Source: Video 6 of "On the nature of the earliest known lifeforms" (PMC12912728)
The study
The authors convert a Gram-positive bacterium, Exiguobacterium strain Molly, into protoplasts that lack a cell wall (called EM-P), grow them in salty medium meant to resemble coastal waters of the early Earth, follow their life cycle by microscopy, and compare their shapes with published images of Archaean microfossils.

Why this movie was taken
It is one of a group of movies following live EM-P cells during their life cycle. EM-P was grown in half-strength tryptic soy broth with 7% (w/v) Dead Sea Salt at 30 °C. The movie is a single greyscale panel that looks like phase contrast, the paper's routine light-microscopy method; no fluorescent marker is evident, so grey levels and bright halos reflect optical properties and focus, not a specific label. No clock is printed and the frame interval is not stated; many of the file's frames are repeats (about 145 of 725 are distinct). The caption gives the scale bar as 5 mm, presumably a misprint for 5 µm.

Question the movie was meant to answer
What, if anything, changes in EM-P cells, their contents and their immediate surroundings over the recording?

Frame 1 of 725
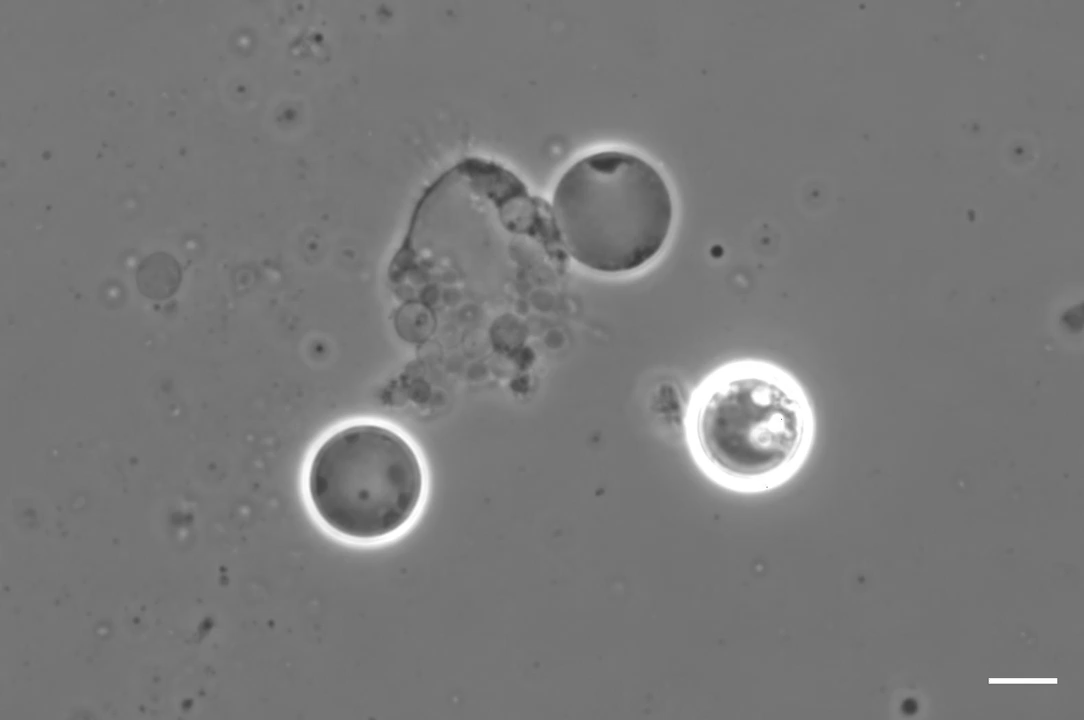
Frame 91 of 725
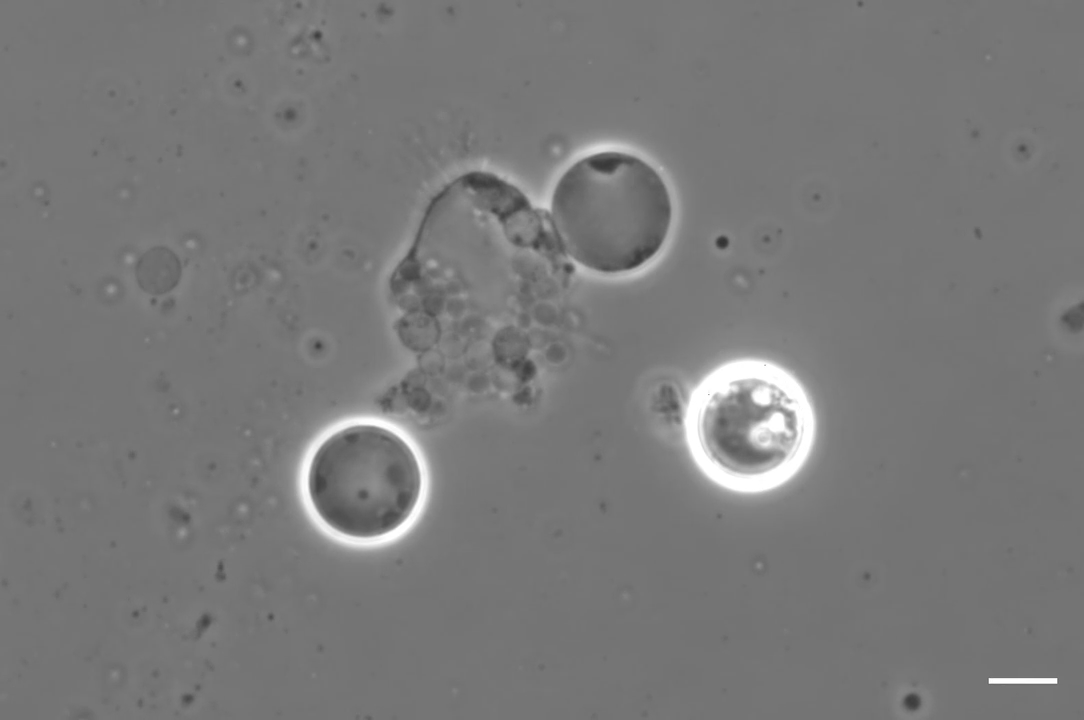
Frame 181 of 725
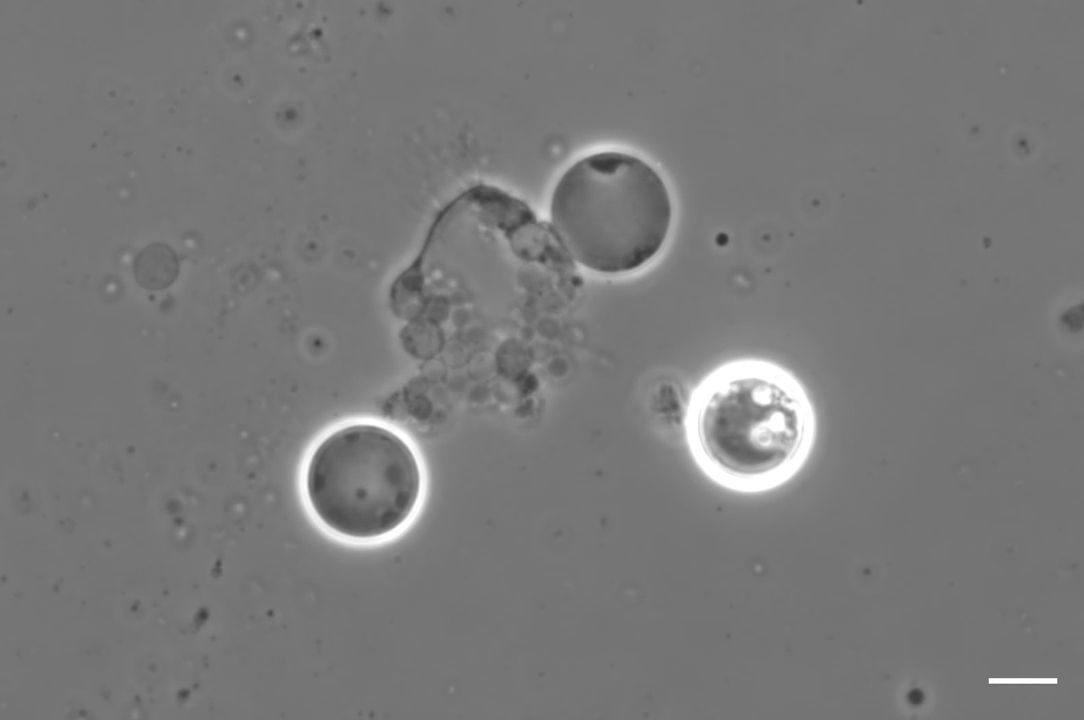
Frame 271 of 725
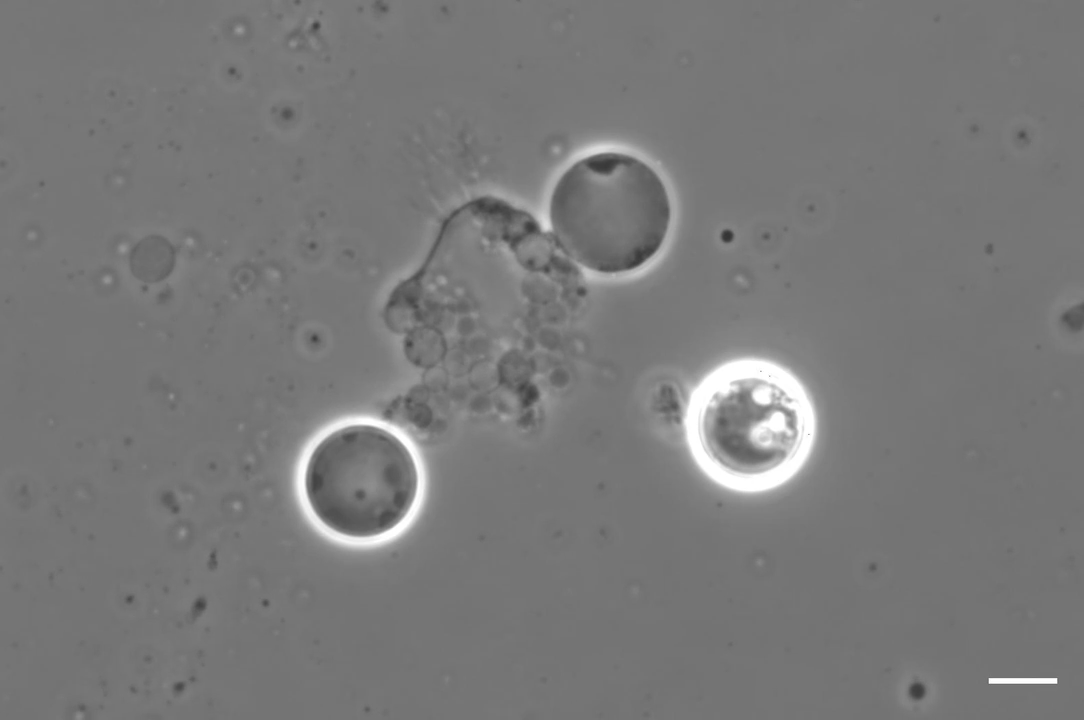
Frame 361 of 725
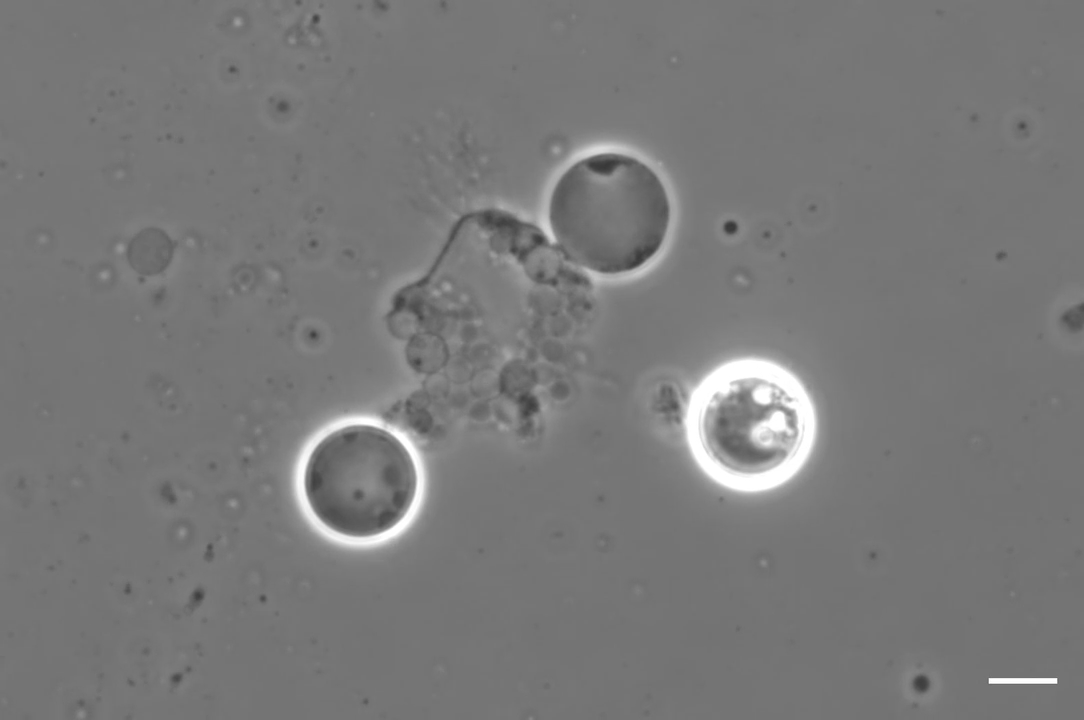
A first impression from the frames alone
Branched, beaded thread fan converges on one hub and stays behind on the substrate. Seen: short threads lie outside the crown at frame 1, lengthen into view as it withdraws, and at the near-glass focus form a branching, partly beaded tree meeting at a dark hub. The hub stays put from about 597 to 721 while dense cytoplasm leaves it. Established: membrane tubes pulled from separate sticking points toward one moving body can zip together into Y-junctions and can pearl into beads. Inference: a tree merging toward the cell is what such coalescence would give, so a wall-less bacterium may leave retraction fibres without a eukaryotic cytoskeleton. Released DNA or matrix strands remain possible. Persistent strings left by a ruptured protoplast also bear on the filamentous microfossils the paper compares.

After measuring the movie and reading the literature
Burst wall-less bacterium leaves a branching thread anchor
In one burst, wall-less bacterial cell, the shrinking remains withdrew from where the cell had sat and left a branching fan of thin, partly beaded threads there, still joined to the remains by one long cord; what the threads are made of was not tested.

What the threads are made of, whether they touch the glass and whether they fuse cannot be tested here. What follows rests on one cell.

The threads are real. In Video 6 a ruptured wall-less cell withdraws its upper edge, from y=160 at frame 1 to y=237 at frame 541, and threads outside it come into view while focus looks steady. A focus change at frames 577-597 then reveals a branching, partly beaded tree meeting at a dark hub. The hub moves about 2 px between frames 597 and 723, and three beads 1 px or less.

Videos 5 to 8 follow this same cell. At the start of Video 5 it covers the area of the later fan, with no threads outside it; they appear as the edge recedes. Nobody can see beneath the intact cell, so the threads could have been there already. In Video 7 the remnant moves away still attached: a faint veil narrows to a beaded cord, and one side strand swings in, its gap to the hub column falling from 50 to 7 px. That is the junction movement the first reader asked for, but it is one strand. The upper strands and left strands stayed still, so zipping is not shown to have built the tree. In Video 8 the cord shortens, with three distances along its lower part falling to 0.87-0.88; a feature nearer the fan moved only 2 px and another track failed.

The best explanation is many sticking points drawn into strands as the body shrank and was displaced (0.65). Membrane is favoured because the cord merges with the envelope. DNA or a composite is not excluded: the paper stains DNA around lysed cells, and recoil suits an elastic strand too. 'Retraction fibre' is a description of shape, not of composition.

The authors report 'long strings of membrane debris' in the captions of Videos 7-9 and thin strands in Appendix figure 6. I found no account of the fan, its footprint or the swinging strand in the passages and five figures examined; Figure 2 and several appendix figures were not seen. The nearest work describes branched, beaded retraction fibres in animal cells and vesicles, and tube-to-bead change is described in this organism. What is left as new is the same look in one burst wall-less bacterium. The only independent field, Video 9, had strands without a fan. Membrane and DNA dyes, DNase and a non-stick surface would decide.

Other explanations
1. Released DNA, or a DNA/protein/membrane composite, stuck to the surface and drawn out by the remnant (0.3). For: abundant extracellular DNA around lysed cells; the cord recoils. Against: stained DNA there appears as diffuse clouds, not trees; the Video 7 veil looks like a tapering envelope. Not excluded. It shares the pulling mechanism with the best explanation.
2. Matrix or an already branched structure beneath the cell, merely uncovered (0.2). For: the area under the cell is hidden, and most branches are static once in focus. Against: the fan is continuous with the remnant, matches the footprint, and one strand moved with the pull.
3. Focus artefact (0.02). It explains the sudden sharpness at 577-597, not the exposure before 541 or the persistence through Videos 7 and 8.
4. Filaments or strings of daughter cells as in the authors' life cycle (0.08). For: beads, and the organism makes such extensions. Against: appearance follows withdrawal; no tip growth seen.
Rival 1 overlaps with the best explanation, so the figures do not sum to 1.

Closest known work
PMC11900186 (opened by passages; nearest): retraction fibres are membrane nanotubes pulled from the cell rear, anchored at tips and along their length, mostly branched with three-way junctions, with bulges preferring junctions; branched tubules were also reproduced from giant plasma membrane vesicles. Same geometry and beads; differs in being animal cells or their membranes, with known composition. Left as new: the same look in one ruptured wall-less bacterium.
PMC10963365 (opened by keyword passages): same organism; hollow filamentous extensions, membrane tethers, tube-to-bead change compared with Rayleigh-Plateau instability, lysis debris and extracellular DNA. Differs: no surface fan left by withdrawal in the passages read.
PMC12912728 (opened, source): long strings of membrane debris at lysis; not the tree, in the passages read.
PMC12887596 (abstract only): retraction fibres and migrasomes in Dictyostelium.
PMC8832490 (abstract only): nanotubes pulled from vesicles and cells by actin and motors.
PMC6039474 (abstract only): extracellular DNA at the base of wall-less Mycoplasma biofilms, relevant to the DNA rival.
Searches for bacterial protoplasts, L-forms or Mycoplasma leaving such fibres gave no match; the search was limited.

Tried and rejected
SIFT was unavailable, replaced by ORB. Registered kymographs ran out of memory, replaced by native-pixel kymographs. The ridge filter also fires on remnant and cell edges, so it cannot prove absence elsewhere; for that reason the old footprint of the lower-left intact cell (14.5 per 1000 px) failed as a control. Whether displaced intact neighbours leave threads is thus not settled. Absolute sizes dropped because scale bars disagree. A fan left fully detached was rejected: it is still joined to the remnant in Videos 7 and 8. Merging as the origin of the whole tree is not supported: 1 strand moved clearly, most did not. Strictly uniform cord shortening was withdrawn because the upper stem was not tracked reliably. Flow was not measured.

